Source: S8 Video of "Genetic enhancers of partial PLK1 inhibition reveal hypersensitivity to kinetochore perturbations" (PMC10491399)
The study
The authors partially inhibit PLK1, a kinase needed for mitosis and cytokinesis, with low doses of chemical inhibitors, remove other genes by CRISPR or siRNA, and examine how human cells proliferate and divide. One of these genes is KIF18A, which encodes a kinesin motor protein that regulates microtubules near kinetochores.

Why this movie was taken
It shows the combined treatment; a companion movie shows the inhibitor with a non-target siRNA. The cells are hTERT RPE-1 (human retinal pigment epithelial cells), treated with siRNA against KIF18A and the PLK1 inhibitor BI2536 at its IC30 for proliferation (5 nM). Green is H2B-GFP (histone, marks DNA/chromosomes); magenta is α-Tubulin-mRFP (microtubules). Single panel, spinning-disc confocal, 40X oil objective, one image every 5.5 min. The printed clock runs from -192.5 to 220.0 min; zero is a reference point chosen by the authors. Filming took place 72 h after the first transfection and inhibitor addition. No scale is given.

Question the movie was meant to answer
How do the chromosomes, microtubules and nuclei of a cell under both treatments look and change over the filmed period?

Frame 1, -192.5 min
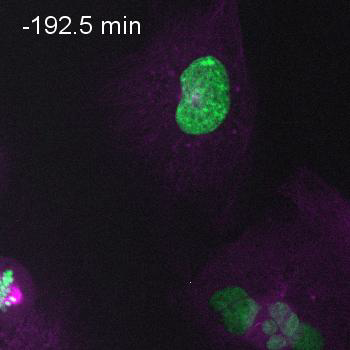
These RPE-1 cells must build a two-poled spindle, attach every chromosome to it, and split both chromosomes and cytoplasm. From other work, PLK1 matures centrosomes so they nucleate enough microtubules, stabilises kinetochore attachments and helps trigger cytokinesis. KIF18A, a kinesin-8, walks to the plus ends of kinetochore microtubules and dampens their growth, which confines chromosomes near the spindle equator. The experiment asks what happens when PLK1 is only partly inhibited and KIF18A is depleted.

The central cell is in interphase: H2B-GFP fills one smooth-edged, indented nucleus with finely textured, uncondensed chromatin, and tubulin spreads as a faint network through a flat cytoplasm. The small tubulin focus at the nucleus near its indentation is probably the centrosome region. G2 is possible, but this frame cannot establish it.

Its neighbours suggest that division is already going wrong after 72 h of treatment. One flat cell, or closely apposed cells, holds large lobed nuclei beside a cluster of small ones, as expected when scattered chromosomes are enclosed separately after a faulty mitosis, though that division was not filmed. At the field edge, a rounded mitotic cell carries condensed chromosomes against a compact, intense tubulin mass; too little of it is visible to judge spindle polarity.

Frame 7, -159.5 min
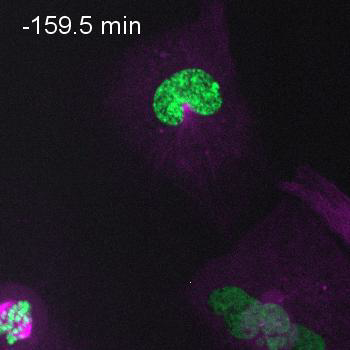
The central cell is entering mitosis, so the earlier nucleus was probably in late G2. H2B-GFP gradually gathers into coarse clumps and threads, most clearly over the last 10 to 15 minutes, as chromatin condenses in prophase. The nuclear outline stays sharp and no spindle has invaded, suggesting that the envelope still holds.

The tubulin focus behaves as a centrosome: it shifts from overlying the nucleus to its edge, brightens, and sends out an aster as the nucleus turns and folds into a deep cleft around it. Dynein on the nuclear envelope, pulling along these microtubules, could make that cleft. Only one focus is resolved. Prophase centrosomes often separate before envelope breakdown, and PLK1 promotes this, so partial inhibition may be delaying separation, although two close centrosomes could look the same.

The edge cell stays mitotic throughout these 33 minutes, without visible anaphase. Its chromosomes remain scattered, now between tubulin masses on two sides, hinting at a bipolar spindle without a tight metaphase plate.

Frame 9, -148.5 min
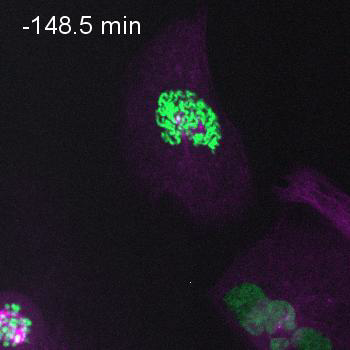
The central cell moves from early to late prophase, and its centrosomes are now separating. Within 11 minutes H2B-GFP resolves from clumps into distinct, winding chromosome threads, as condensin compacts the chromatin. The once smooth nuclear rim turns ragged, with thread ends projecting on one side, so the envelope is probably failing or has just broken down. No marker shows the envelope, and no spindle fibres are yet organised among the chromosomes.

Two tubulin foci appear over the nucleus by -154 min and lie farther apart by -148.5 min. The single focus was therefore probably a close centrosome pair, and any block to separation is not complete. In other work the kinesin Eg5, recruited downstream of PLK1, drives this step; residual PLK1 activity may suffice. The cytoplasm also draws inward, consistent with early mitotic rounding.

The edge cell remains mitotic at 44 minutes of filming, its chromosomes still scattered through the tubulin, consistent with prolonged failure to align.

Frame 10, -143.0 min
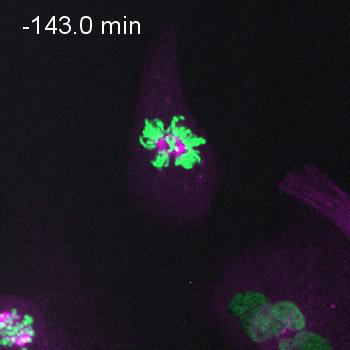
The central cell has entered prometaphase: its envelope has evidently broken down, and microtubules now reach the chromosomes. Within 5.5 minutes the rounded territory of threads collapses into a rosette, with thickened arms splayed outward around two much brighter tubulin foci. Early attachments and dynein probably pull kinetochores inward, while arms trail or are pushed out by polar ejection forces. The brighter foci suggest stronger microtubule nucleation, so partial PLK1 inhibition has not abolished it.

The two poles lie closer together than before, with some chromatin between them. Centrosomes not fully separated at envelope breakdown can draw together before Eg5 pushes them apart again, but tilting of the axis would also shorten the apparent distance. A short or near-monopolar spindle is possible; one frame cannot settle this. The cell body narrows, leaving a tapered tail, as rounding continues.

The edge cell's tubulin masses flank its chromosomes more clearly, supporting a bipolar spindle, yet the chromosomes still spread between the poles without forming a tight plate.

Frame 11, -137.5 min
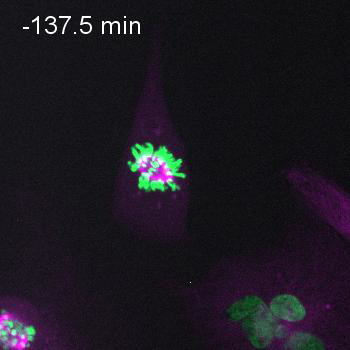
The central cell is building its spindle inside the chromosomes. The gapped rosette of five and a half minutes ago closes into a smaller, more continuous ring, with H2B-GFP-labelled arms pointing outward and tubulin filling much of the middle. Microtubules now overlap the inner ends of many chromosomes, as expected if kinetochores are being captured and drawn in while polar ejection forces push the arms out. In other work, normal cells pass through a similar prometaphase ring around the young spindle, so the ring alone is not a defect.

Two tubulin-rich regions remain, broader and less distinct, with some chromatin still between them. They have not clearly moved apart, so a short bipolar spindle, a tilted one and near-monopolarity all remain possible. The cell body and its tail narrow further as rounding continues.

The edge cell's chromosomes remain scattered among tubulin, still without a plate or anaphase after 55 minutes of filming.

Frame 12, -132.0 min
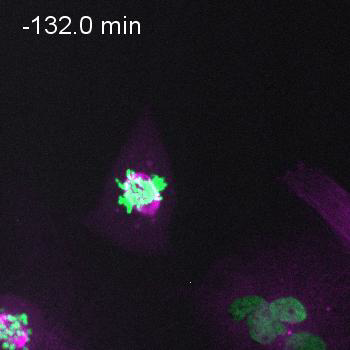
The central cell's spindle now looks bipolar. Over these 5.5 minutes the tubulin that lay inside the chromosome ring emerges as two masses on opposite sides of the chromosomes, the lower one larger and brighter. This makes the near-monopolar reading less likely: Eg5 sliding antiparallel microtubules has probably pushed the poles apart, and residual PLK1 activity was enough to permit it. The unequal masses could reflect uneven nucleation or a spindle tilted out of the focal plane.

The ring has filled in, with H2B-GFP overlapping tubulin across the middle, so most chromosomes now lie on or within the spindle. They form a broad mass with arms and clumps splayed sideways, not a plate. At about 11 minutes after the envelope was clearly gone, that is still ordinary prometaphase, too early to blame KIF18A loss. The cell's long tail retracts as rounding continues.

The edge cell, mitotic for at least 60 minutes, keeps its chromosomes scattered between two tubulin masses, without anaphase.

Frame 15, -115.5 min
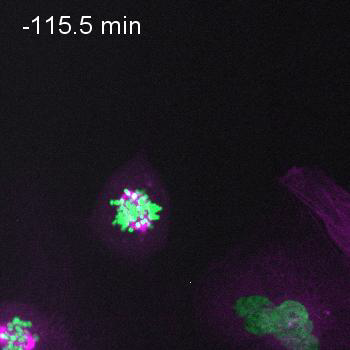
The central cell has a bipolar spindle but fails to gather its chromosomes at the equator. At -126.5 min H2B-GFP forms a broad, ragged band between the two tubulin masses, the nearest it comes to a plate. It then loosens, and by -115.5 min short rods and dots lie over both polar regions while other chromosomes still splay sideways. Some of the dots may be chromosomes seen end-on.

About 28 minutes or more after envelope breakdown, alignment looks delayed: the untreated companion cell has a compact plate by 16.5 to 22 min after breakdown. The absence of anaphase is not yet abnormal, since that cell divides only at 44 to 49.5 min. KIF18A loss would let kinetochore microtubules grow and shrink over longer distances, carrying chromosomes off the equator, and weakened PLK1 activity probably makes attachments less stable. This movie alone cannot separate the two contributions.

The cell keeps rounding. The edge cell, mitotic for at least 77 minutes, shows a similar but longer failure, with compact, dot-like chromosomes scattered between its tubulin masses.

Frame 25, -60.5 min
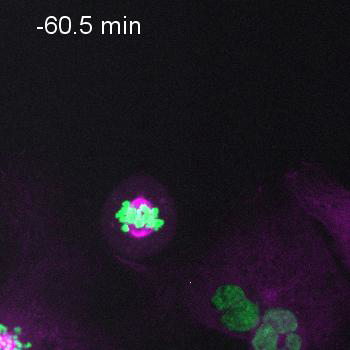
The central cell is held in mitosis, with a bipolar spindle that gathers its chromosomes only loosely. H2B-GFP-labelled chromosomes largely clear the poles by -99 min, spread into a broader mass as the spindle axis swings, then narrow again into a thick, ragged band by -60.5 min. Congression forces therefore still work, but positioning stays imprecise, as expected if KIF18A loss leaves kinetochore microtubules poorly damped; weakened PLK1 activity may add unstable attachments. Some of the apparent spread could come from spindle tilt.

More than 80 minutes after envelope breakdown there is no anaphase, so the spindle checkpoint is probably still active. The chromosome arms look shorter and thicker, consistent with continued compaction during a long arrest, and the cell is now fully round.

The edge cell has been mitotic for at least 132 minutes, with chromosomes around a central tubulin mass; its polarity is now unclear because it is cut off. The neighbouring lobed nuclei stay in interphase but resolve into a brighter pair and a dimmer cluster, which may belong to two overlapping cells.

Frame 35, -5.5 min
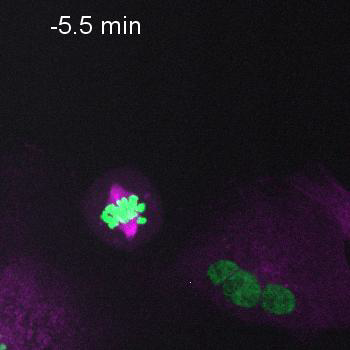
The central cell is still arrested in mitosis, about 137 minutes after its envelope was clearly gone, and its chromosomes move away from the equator and back instead of settling. The thick band loosens between -49.5 and -16.5 min, when a few H2B-GFP-labelled chromosomes sit over or beside the poles. By -5.5 min both poles are clear and a ragged, tilted band has re-formed. Such repeated excursions fit poorly damped kinetochore microtubules after KIF18A loss, with weakened attachments from partial PLK1 inhibition probably adding to them. The checkpoint probably remains unsatisfied.

The spindle stays bipolar, and its poles become tapered and about 23% farther apart than at -60.5 min. KIF18A loss lengthens spindles in other work, but the axis tilting into the focal plane would look the same.

The dimmer nuclear cluster slides out of view, supporting two overlapping cells. The flat cell left behind carries a touching pair of nuclei plus a third of similar brightness, near one tubulin focus. The edge cell is now almost outside the field, but compact, chromosome-like bodies still show at the corner at -5.5 min, without visible anaphase, so it has probably been mitotic for at least 187 minutes.

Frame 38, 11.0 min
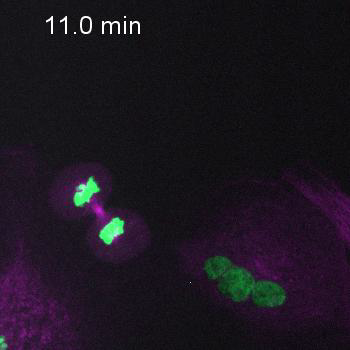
The central cell has escaped its arrest: it separates its chromosomes between 0 and 5.5 min and is cleaving by 11 min, roughly 145 minutes after its envelope was clearly gone. At 0 min the band was still thick, with small H2B-GFP dots toward both poles. The checkpoint was therefore probably satisfied by attachment without tight alignment, since it senses kinetochore attachment rather than plate shape; slow slippage is less likely given so prompt and orderly a separation. APC/C activation would then release separase to cut cohesin.

At 5.5 min two masses have parted, but one or two small chromatin pieces trail on the midzone side of one set, suggesting lagging chromosomes. By 11 min they are no longer distinct and no bridge is visible, although pieces outside the focal plane would be missed.

The waist already visible at 5.5 min becomes a deep furrow, gathering midzone microtubules into one bundle. In other work PLK1 recruits Ect2 there to activate RhoA; residual activity evidently suffices for ingression. Abscission remains untested.

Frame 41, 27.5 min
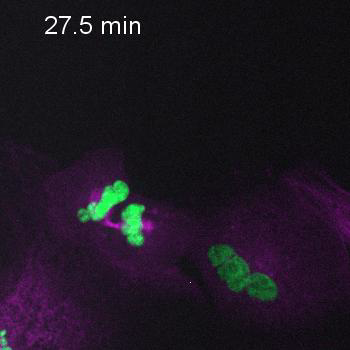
The daughters are exiting mitosis and rebuilding their nuclei as chains of lobes rather than smooth ovals. Between 11 and 22 min the jagged chromosome masses swell and round off, as expected when chromatin decondenses and envelopes re-form, though no marker shows the envelope. By 27.5 min one daughter carries a small, round H2B-GFP body at the end of its nucleus, a likely micronucleus unless it connects outside the focal plane. The pieces that trailed at 5.5 min belonged to the other set, so they are an unlikely source. A curl of chromatin standing off the poleward side of this set at 16.5 min lies at the same end and is a better candidate.

In other work, KIF18A loss leaves chromosomes unevenly positioned at anaphase, so envelopes close around loosely packed groups. That may not be needed for the lobes, because a companion cell given only the PLK1 inhibitor and control siRNA also re-forms lobed nuclei, without a separate body.

Tubulin foci sit on the outward side of each nucleus, in a cleft at 22 min, probably marking centrosomes around which the chromatin curved.

The midzone bundle thins into an intercellular bridge, then bends as the daughters flatten and their nuclei draw closer. The intact bridge means abscission is not yet shown.

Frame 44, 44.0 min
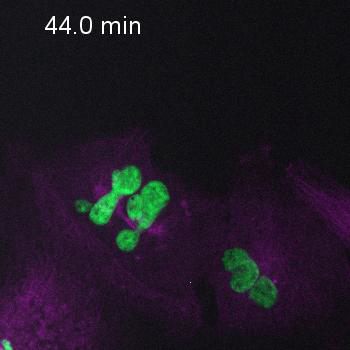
The daughters are expanding their nuclei without smoothing them, so the irregular shape left by mitosis is being carried into early G1. Over 16.5 minutes the H2B-GFP masses enlarge and change from dense and uniform to a finer texture with dark pockets, probably re-forming nucleoli. Decondensing chromatin and nuclear import would drive this swelling.

Growth occurs mainly in the lobes, while the links between them stay narrow. One daughter's nucleus becomes a dumbbell, and its small round body persists at one end, strengthening the micronucleus reading. In the other daughter, a larger terminal lobe moves away from the main nucleus until only a thin chromatin neck joins them. That neck lies where the centrosomal focus and the bridge microtubules converge, so microtubules may be holding or pinching it, though uneven envelope assembly around loosely packed chromosomes could suffice.

The intercellular bridge persists, crowded between the nuclei, as the centrosomal foci dim and the cells spread. Abscission is still unresolved, but there is no sign of furrow regression.

The edge cell's chromosomes show again at the field corner, still compact and beside bright tubulin at 38.5 min. If it is the same cell, it has been in mitosis for more than 235 minutes.

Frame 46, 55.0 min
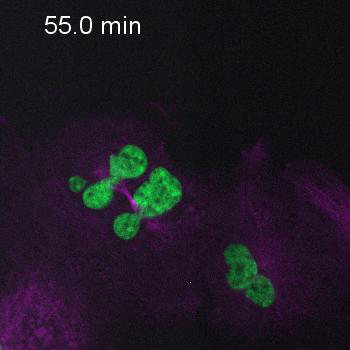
The daughters keep enlarging their nuclei in early G1, and now reshape them unevenly. H2B-GFP texture coarsens around dark pockets, probably nucleoli, as chromatin decondenses and nuclear import continues. In one daughter, the side lobe merges into the main nuclear outline, giving a broader, more compact body, so some irregularity can be smoothed by swelling. The thin chromatin neck to its terminal lobe does not relax, and the other daughter remains a dumbbell.

Both necks lie between a centrosomal tubulin focus and an end of the intercellular bridge. This strengthens the idea that microtubules running from centrosome to bridge constrain the nuclei, although gaps left between chromosomes at envelope assembly could produce the same necks.

The small round body persists, tapering toward its nucleus, so a fine chromatin connection cannot be excluded. The bridge straightens and its microtubules converge on a bright point beside one nucleus, probably near the midbody. It remains uncut about 50 minutes after anaphase, which is not unusual for abscission.

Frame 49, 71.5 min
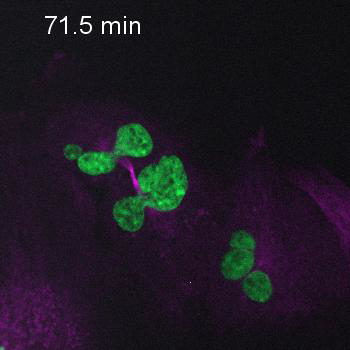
The daughters continue early G1 expansion while keeping the lobed nuclei that mitosis gave them. The terminal lobe on one nucleus swells most clearly and develops dark, probably nucleolar pockets, so it seems to import protein and decondense chromatin like the main body. Its neck looks slightly broader at 71.5 min, but this rests on one frame. The other nucleus loses the notch in one lobe yet keeps its dumbbell waist: swelling smooths local dents more readily than constrictions, which still sit at the ends of the bridge.

The small body looks round and separated from its nucleus at 60.5 min before touching it again, favouring a true micronucleus over a tethered bleb. Its dimmer H2B-GFP could reflect less compact chromatin or a position partly out of focus.

The bridge pivots as the daughters shift but keeps a dense, continuous microtubule bundle about 66 to 70 minutes after anaphase began. Abscission is therefore not evident, though the timing is not yet abnormal.

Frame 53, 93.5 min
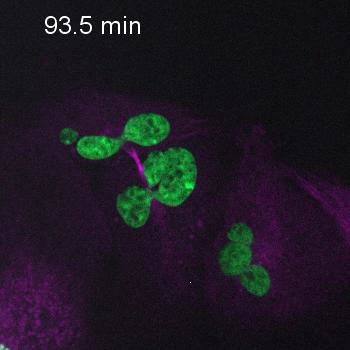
The daughters' lobed nuclei are becoming more constricted in early G1, not rounding up. In the dumbbell nucleus, the lobes pull apart and taper toward a thin H2B-GFP neck, as if the chromatin link is under tension while the cell spreads. In its sister, a gap opens beside the bridge end by 77 min and persists, while the neck to the terminal lobe narrows to a fine strand; the broader neck at 71.5 min did not last. A groove also reappears between the side lobe and main body, so that lobe had probably pressed or folded against it instead of fully merging.

Both necks still lie where bridge microtubules end, with diffuse tubulin on the far side, supporting microtubule constraint without proving it. The small body is clearly separated from its nucleus by 93.5 min, strengthening the micronucleus reading.

The bridge's microtubule bundle remains continuous about 88 to 93 minutes after anaphase onset, so abscission is still not evident.

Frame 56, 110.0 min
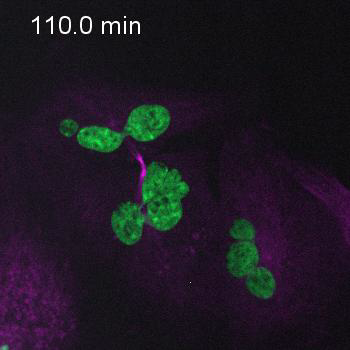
The lower daughter's nucleus crumples abruptly, suggesting a sudden loss of tension on its envelope. Its main body lengthens and gains flat sides by 104.5 min, then within 5.5 minutes folds into deep scallops; the terminal lobe's rim turns serrated too. H2B-GFP texture stays open, so this is unlikely to be condensation for mitosis or apoptosis. In other cells, nuclei wrinkle when cytoskeletal tension drops or the cell retracts; either could apply here, though no marker reports actin or lamina.

The bridge changes alongside it. Its microtubule bundle, straight at 99 min, is kinked by 110 min and fainter toward the sister, while a dark gap opens between the cell bodies. The daughters may be pulling apart, with bridge microtubules thinning on one side as before abscission, but a faint link remains and focus could contribute.

Fine chromatin strands now border a gap where the bridge ends, again consistent with microtubules constraining the neck. The sister's dumbbell and its separate micronucleus persist.

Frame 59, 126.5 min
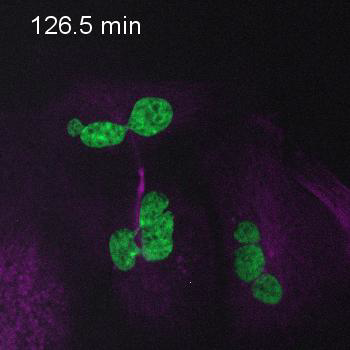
The daughters are moving apart, and the lower one's crumpled nucleus is losing its folds while becoming more compact. Its deep scallops shallow between 110 and 121 min, leaving mainly one cleft by 126.5 min as the main body lengthens roughly along the bridge. Over the same 16.5 minutes the nucleus's projected area falls by about 13%. Renewed spreading should flatten and widen it, so simple recovery of spreading tension does not explain the smoothing; the nucleus may instead be narrowing under pull along the bridge, growing taller, or losing volume. The quick change still argues against lasting nuclear damage.

The bridge straightens and lengthens across the widening gap between the cells. Its tubulin fades progressively on the sister's side until only a trace reaches that nucleus, while a thicker bundle persists on the lower side. Such one-sided microtubule loss beside the midbody commonly precedes abscission, but stretching or defocus could contribute, and membrane separation cannot be seen. About 121 to 126 minutes after anaphase onset, cytokinesis is still holding.

The lower bundle still runs into the gap bordered by two chromatin strands, so the lobes remain tethered around it. The sister's neck is now thread-thin, and its micronucleus touches the nucleus again and has begun to shrink.

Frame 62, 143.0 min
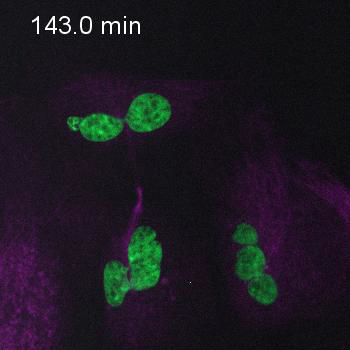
The daughters are still joined as they pull apart, but their bridge microtubules are now very unequal: the sister's side is reduced to a faint tubulin thread, while the lower daughter keeps a bundled remnant as it moves away. The bundle's end travels with that cell, then curves, dims and splays at its base, as if losing tension and merging into the interphase array. Thinning beside the midbody is expected before abscission, but about 140 minutes after anaphase onset the trace of tubulin on the sister's side means no break is shown.

The lower nucleus keeps shrinking in outline. Its cleft closes to a notch, and its terminal lobe lies closer alongside, narrowing the gap between the chromatin strands. The sister's larger lobe rounds up, consistent with less pull, but its thread-thin neck persists.

The micronucleus has lost about a third of its area since 121 min, and its H2B-GFP gathers into a brighter rim and strands around dark pockets. Its total H2B-GFP signal does not fall, so the chromatin is probably compacting instead of leaving focus. Envelope rupture could collapse it this way, though no marker tests that.

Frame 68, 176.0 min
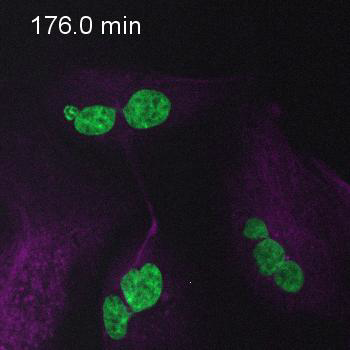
The daughters remain joined, so cytokinesis is still unfinished about 170 to 175 minutes after anaphase onset. A faint tubulin thread runs from the bundled remnant to the sister, clear at 159.5 and 176 min, and pulls straight as the lower cell moves away. The bright bend between the thick and thin segments may be near the midbody. This bridge lasts longer than in companion cells, where bridge tubulin fades about 110 to 120 minutes after anaphase onset both without treatment and with the PLK1 inhibitor alone. A delay in abscission is therefore likely here, but single cells cannot assign it to the combination.

The lower nucleus loses its side notch by 154 min, then shortens and folds inward facing the bridge from about 165 min, becoming heart-shaped. Bridge microtubules now end near this cleft and may indent it. Its terminal lobe stays attached by a narrow neck.

In the sister, the lobes move apart and their chromatin link thins to a very faint H2B-GFP strand by 170.5 to 176 min, so the nucleus is nearly, but not visibly, divided. Its micronucleus keeps its reduced size and patterned rim; a single collapse would leave it like this, and nothing indicates a progressive one.

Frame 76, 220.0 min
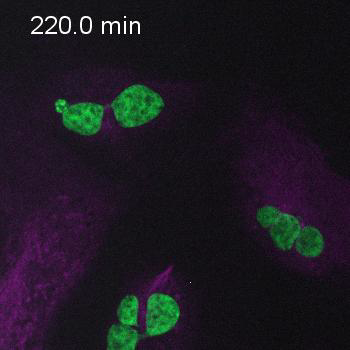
The daughters probably sever their last visible link near the end, about 200 to 215 minutes after anaphase onset. The sister-side tubulin thread dims at 192.5 to 198 min but is clear again at 203.5 min, so that dimming was not a break. At 209 min only a faint stretch nearest the sister can be followed, and no link is visible at 214.5 and 220 min, while the lower cell's bundle shortens into a stub that no longer points at the sister, as expected when tension is released. Abscission or mechanical rupture could do this, and a membrane thread without microtubules would be invisible.

The lower nucleus splits along its cleft between 181.5 and 192.5 min, with bridge microtubules running through the gap. Their position supports microtubules as the wedge, though they could also simply enter a cleft opened by other forces. Its three lobes stay close, with fine chromatin links near the base.

The sister's two lobes have tapered, facing tips still joined by a fine H2B-GFP strand through 220 min, so it is not clearly binucleate. Its micronucleus persists as clumped H2B-GFP. Both daughters thus leave this prolonged mitosis alive but with fragmented nuclei, resembling the neighbour's chain of nuclei.

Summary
Mitosis needs a bipolar spindle that aligns chromosomes, a checkpoint that delays anaphase until they attach, and envelopes that re-form around each chromosome set. The central RPE-1 cell condensed its chromatin by -159.5 min, separated its centrosomes at -154 to -148.5 min and lost its nuclear envelope by about -143 min. Its spindle looked bipolar by -132 min, so residual PLK1 activity was probably sufficient for this step. H2B-GFP-labelled chromosomes then repeatedly gathered into a ragged band and loosened, probably because KIF18A loss left kinetochore microtubules poorly damped and weakened PLK1 destabilised attachments. Anaphase began between 0 and 5.5 min, roughly 145 minutes after envelope breakdown, with possible lagging pieces in one set, and a furrow formed by 11 min. Nuclei re-formed lobed by 27.5 min; the daughter of the other set carried a likely micronucleus, which shrank by about a third between 121 and 143 min. During early G1 the lobes drew apart, in one daughter around bridge microtubules, but fine chromatin strands still joined them. The last visible tubulin link disappeared between 203.5 and 214.5 min, consistent with abscission but not proof of it.

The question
The movie answers partly. For one cell it clearly shows a bipolar spindle (-132 min), prolonged mitosis with loose, unstable alignment (-115.5 to 0 min), chromosome separation (5.5 min), furrowing (11 min), and lobed nuclei that become more divided (27.5, 93.5, 220 min). An edge cell stayed mitotic with scattered chromosomes for at least 187 minutes, and compact chromosomes, probably its own, were still at the field corner at 44 and 104.5 min. Companion cells began anaphase 44 to 49.5 min after envelope breakdown untreated, 38.5 to 44 min with the inhibitor alone and 93.5 to 99 min with KIF18A siRNA alone; another cell under both treatments kept scattered chromosomes for almost 900 minutes. These single cells suggest that KIF18A loss causes much of the delay and that the inhibitor worsens it, but cannot prove synergy. Lobed nuclei are not specific: companion cells without treatment or with either single treatment also made them. Lagging chromosomes, the micronucleus's origin and completed abscission remain uncertain.

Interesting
1. Bridge microtubules may divide interphase nuclei. One daughter's nucleus split between 181.5 and 192.5 min with the bundle in its cleft, and in a companion cell with the inhibitor alone the bridge also ends in the angle between two lobes. The sister's lobes drew apart without an obvious wedge. Confidence is moderate. Cut the bridge by laser or briefly depolymerise microtubules, with a lamin marker, and see whether the lobes rejoin.

2. The lower nucleus crumpled within 5.5 minutes by 110 min and then smoothed, while its projected area fell about 13% by 126.5 min and kept falling. Other cells' nuclei wrinkle at constant volume when loss of tension lets them round up (PMC12910434), but smoothing without re-flattening does not fit simple respreading. An untreated companion's nuclei also crumple, so treatment may not be the cause. Image actin, lamin and nuclear height, and perturb contractility.

3. Anaphase started from a thick, ragged band with dots toward both poles. The checkpoint may accept attached but unaligned chromosomes, although slippage is possible; prompt separation makes me moderately favour satisfaction. Follow Mad1 or Mad2 at kinetochores together with cyclin B1, and test whether MPS1 inhibition shortens the arrest.

